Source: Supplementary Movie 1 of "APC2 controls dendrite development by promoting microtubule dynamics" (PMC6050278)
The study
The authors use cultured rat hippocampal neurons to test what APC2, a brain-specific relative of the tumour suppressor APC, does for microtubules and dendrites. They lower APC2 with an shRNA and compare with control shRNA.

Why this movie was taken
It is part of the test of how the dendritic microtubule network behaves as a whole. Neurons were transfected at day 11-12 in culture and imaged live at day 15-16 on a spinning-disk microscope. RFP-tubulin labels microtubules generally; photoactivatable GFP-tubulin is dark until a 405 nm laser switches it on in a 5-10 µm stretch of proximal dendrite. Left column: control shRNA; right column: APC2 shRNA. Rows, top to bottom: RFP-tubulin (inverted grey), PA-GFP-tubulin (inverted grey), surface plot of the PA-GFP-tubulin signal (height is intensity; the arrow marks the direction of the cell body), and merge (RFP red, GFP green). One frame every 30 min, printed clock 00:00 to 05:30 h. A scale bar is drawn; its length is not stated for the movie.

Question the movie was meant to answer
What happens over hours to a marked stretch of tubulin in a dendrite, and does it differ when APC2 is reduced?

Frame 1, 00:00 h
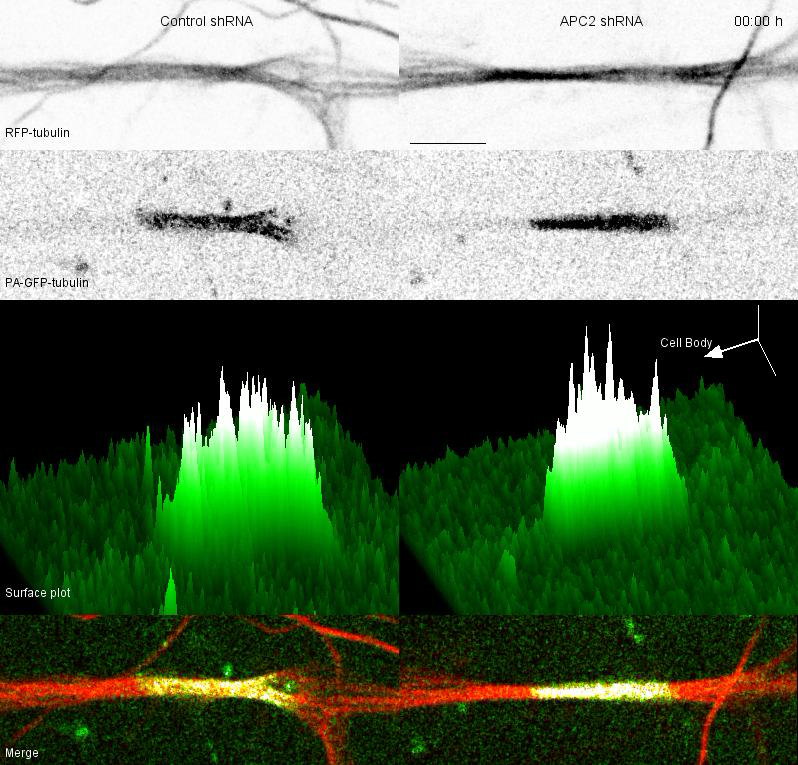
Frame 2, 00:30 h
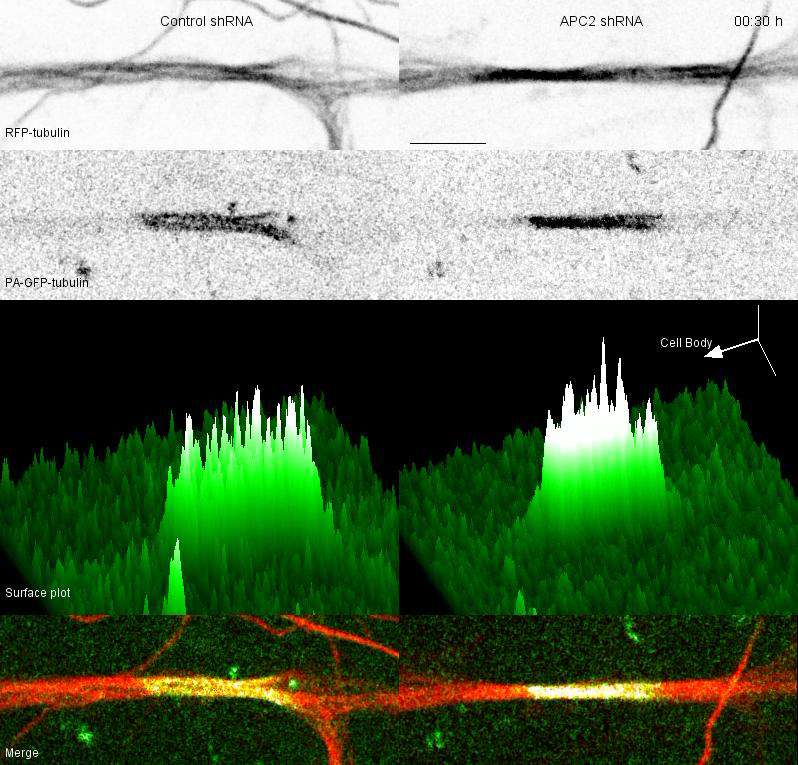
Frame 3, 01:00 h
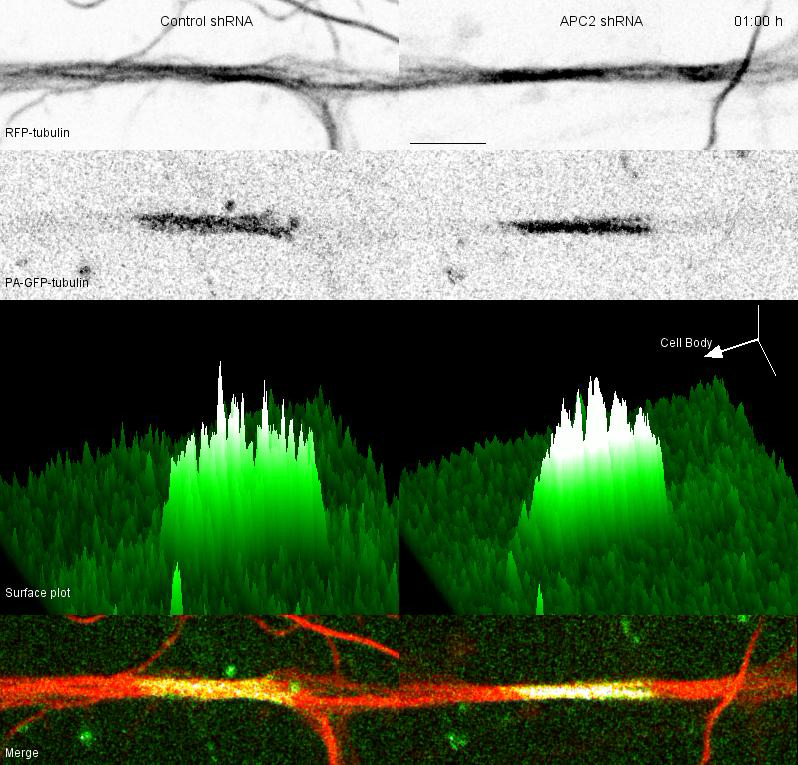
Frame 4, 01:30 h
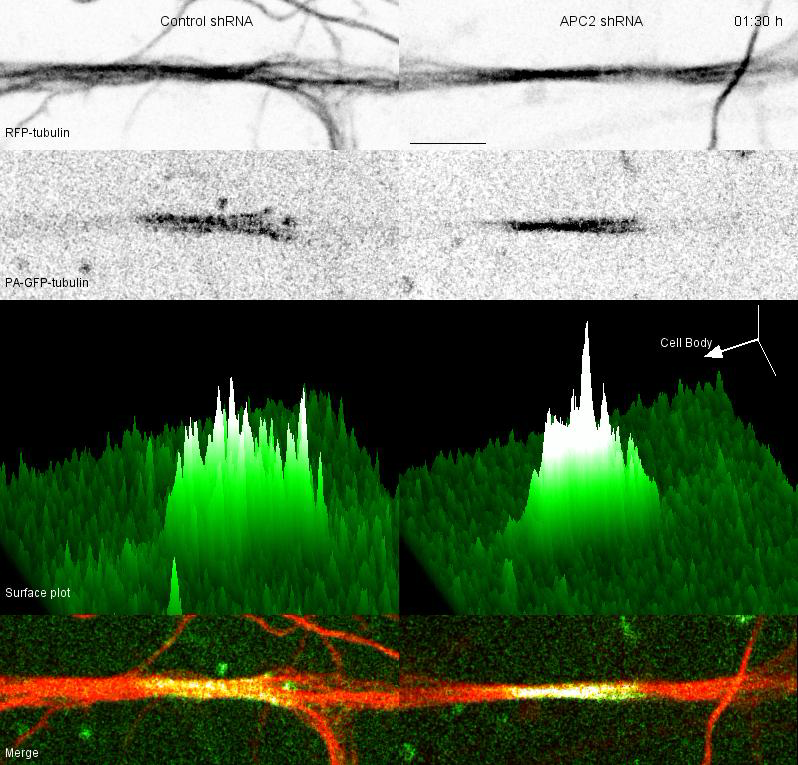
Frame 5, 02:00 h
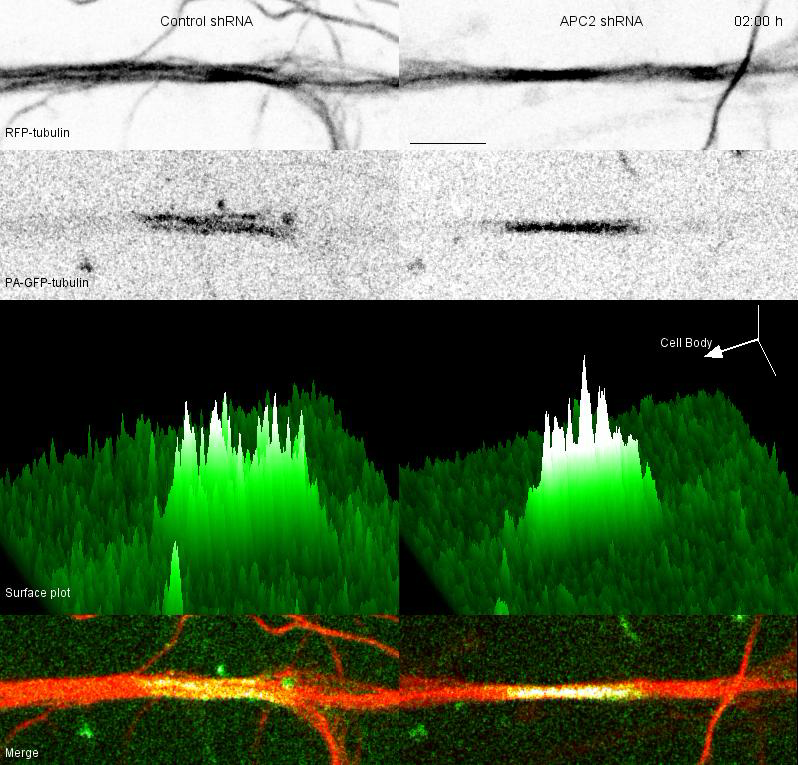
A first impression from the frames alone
Nearly the whole surviving marked cohort moves one way, toward the cell body, leaving no clear stationary or outward-moving remnant. Seen: the leading and trailing ends of the cohort both shift toward the cell body, by roughly half its length over the movie, while the crossing neurite stays almost fixed. Little PA-GFP-tubulin above background remains at the original far end, and none visibly moves outward. Known: dendritic microtubules in mammals are of mixed polarity, so motors anchored to a fixed substrate should push opposite polarities in opposite directions. A one-way cohort is therefore unexpected. Inference: the plus-end-out and minus-end-out microtubules may not both survive in the marked pool, one may be dragged by crosslinks to the other, or the cohort may move as a single crosslinked bundle. If the survivors are stable minus-end-out microtubules, movement toward the cell body leads with plus ends, as anchored dynein would drive. Anchored kinesin-1 would instead push plus-end-out microtubules that way.

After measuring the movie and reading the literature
Marked dendritic microtubules move together toward cell body
In the one filmed nerve-cell branch lacking APC2, the marked stretch of microtubules slid toward the cell body as a unit and left nothing measurable behind, which is the behaviour the source paper names, counts, plots and made this movie to illustrate.

The first reader saw that in the APC2-depleted dendrite the marked tubulin moves one way, toward the cell body, leaving little behind. In this one dendrite the pixels confirm it. Both edges of the activated patch travel the same distance, 66 and 67 px in five hours, while its length stays near 133 px. The place it left falls to the level of dendrite that was never activated, and the region farther out has no sustained gain. A fit of inward, stationary and outward copies of the starting profile gives no stationary part in 10 of 10 frames. Two limits: added-signal tests show that about 6% of the original could hide, and a small outward term (up to 0.047) appears in 6 of 10 frames. I read that as baseline error, but cannot exclude it. The one control dendrite is mostly stationary by the same fit.

One correction is needed. The crossing neurite used as a landmark is in the RFP channel; the GFP channel drifts separately by roughly 4-14 px in the same direction. Net movement is thus about 52-62 px, still over 0.4 of the patch length. The same drift makes survivors seem to gather at one flank, which is false. RFP texture does not show unmarked tubulin moving.

The source paper says this already. It describes full translocation as a unit, always toward the soma, citing this movie, in 60% of APC2-depleted and 41.4% of control dendrites, and separates it from two-way sliding (35% and 27.6%). Fig. 4c plots the distance. Methods made unanimous inward movement the criterion, and the movie was added in review as an example of that class. Absence of an outward remnant is therefore what the movie was chosen to show and is neither typical of all dendrites nor specific to APC2 loss. No supplementary figure shows the assay.

The first reader's puzzle, how a mixed-polarity array moves one way, is untested here: polarity, motors and crosslinks are not imaged. Selective survival of stable microtubules may contribute, but stable ones are only about 66% minus-end-out, so linkage is probably needed too. The nearest outside paper found dynein-dependent retrograde flow of the array, and dynein placed at the membrane moved 84% of marked microtubules inward. Collective inward movement of a mixed array is thus known, though mostly in younger, faster neurites.

Verdict: real, well measured in one dendrite, and already in the source paper.

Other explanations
1. Stage or channel drift. Accounts for about 4-14 of 66 px. As full explanation under 3%. Two of six neurite-matching windows gave -28 px (weak, r=0.29-0.61), still short of 66.
2. Loss at the far end with spread at the near end. Against: equal edge shifts, near-constant length, parallel internal features, entry into dark dendrite. About 5%.
3. Survivors are of one polarity (stable minus-end-out) and alone move. For: signal falls to about 40% (initial value clipped), loss is mainly in the outer dendrite, and stable dendritic microtubules are mostly minus-end-out. Against a pure form: after nocodazole about a third of stable microtubules still have the other orientation (66:34); a third of survivors moving outward would exceed the fitted outward share (0-0.106). Fig. 4i shows unchanged overall polarity but does not measure survivors. About 20% as main reason; may contribute along with linkage.
4. Survivors gather in one flank bundle. Rejected: unactivated GFP dendrite outside the patch shifts down alike (68 to about 80 px; patch 71 to 79 px) while RFP hardly does, so this is GFP/RFP misregistration. Narrowing from 15 to 9-11 px partly reflects less clipping.
5. Whole dendrite dragged or retracting. Against: RFP shape and crossing neurite stay within about 6 px. Under 5%.

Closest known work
PMC6050278 (opened; source): the same observation, named, counted and plotted. Left over: only a residual-fraction fit in one dendrite.
PMC9635824 (opened; nearest outside paper): the microtubule array flows retrogradely in neurites, slowed by dynein inhibition; present but slower in dendrites at later stages; membrane-recruited dynein moves 84% of marked mass inward, 10% outward, 6% stationary, linked to plus-end-in microtubules. Same: one-way collective flow of a mixed array. Differs: mostly day 1, 0.53 µm/min, no APC2.
PMC9635826 (opened): photoactivated network moves as a whole, retrograde flow retained in stage 3 dendrites and dampened with maturation. Differs: no APC2.
PMC12718633 (opened): stable microtubules flow retrogradely at about 0.15 µm/min in stage 2b neurons. Differs: stage, speed, no APC2.
PMC5746200 (opened): stable dendritic microtubules about 66% minus-end-out after nocodazole. Differs: orientation only, no movement of patches.

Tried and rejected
Single flank bundle (apparent 7.5 px offset): rejected as channel drift. Inward movement of RFP texture: no peak away from zero; uninformative since shape dominates. Outward term up to 0.047: not accepted, not excluded below about 5% of the original. Neurite matching in GFP gave -28 px in the first window and, without the dendrite, in the last (r=0.29-0.61): judged unreliable against debris and middle windows. First profile script failed on array shape, corrected in a check. Not possible with these files: polarity of the marked microtubules, motor inhibition, rescue, other APC2-depleted dendrites.

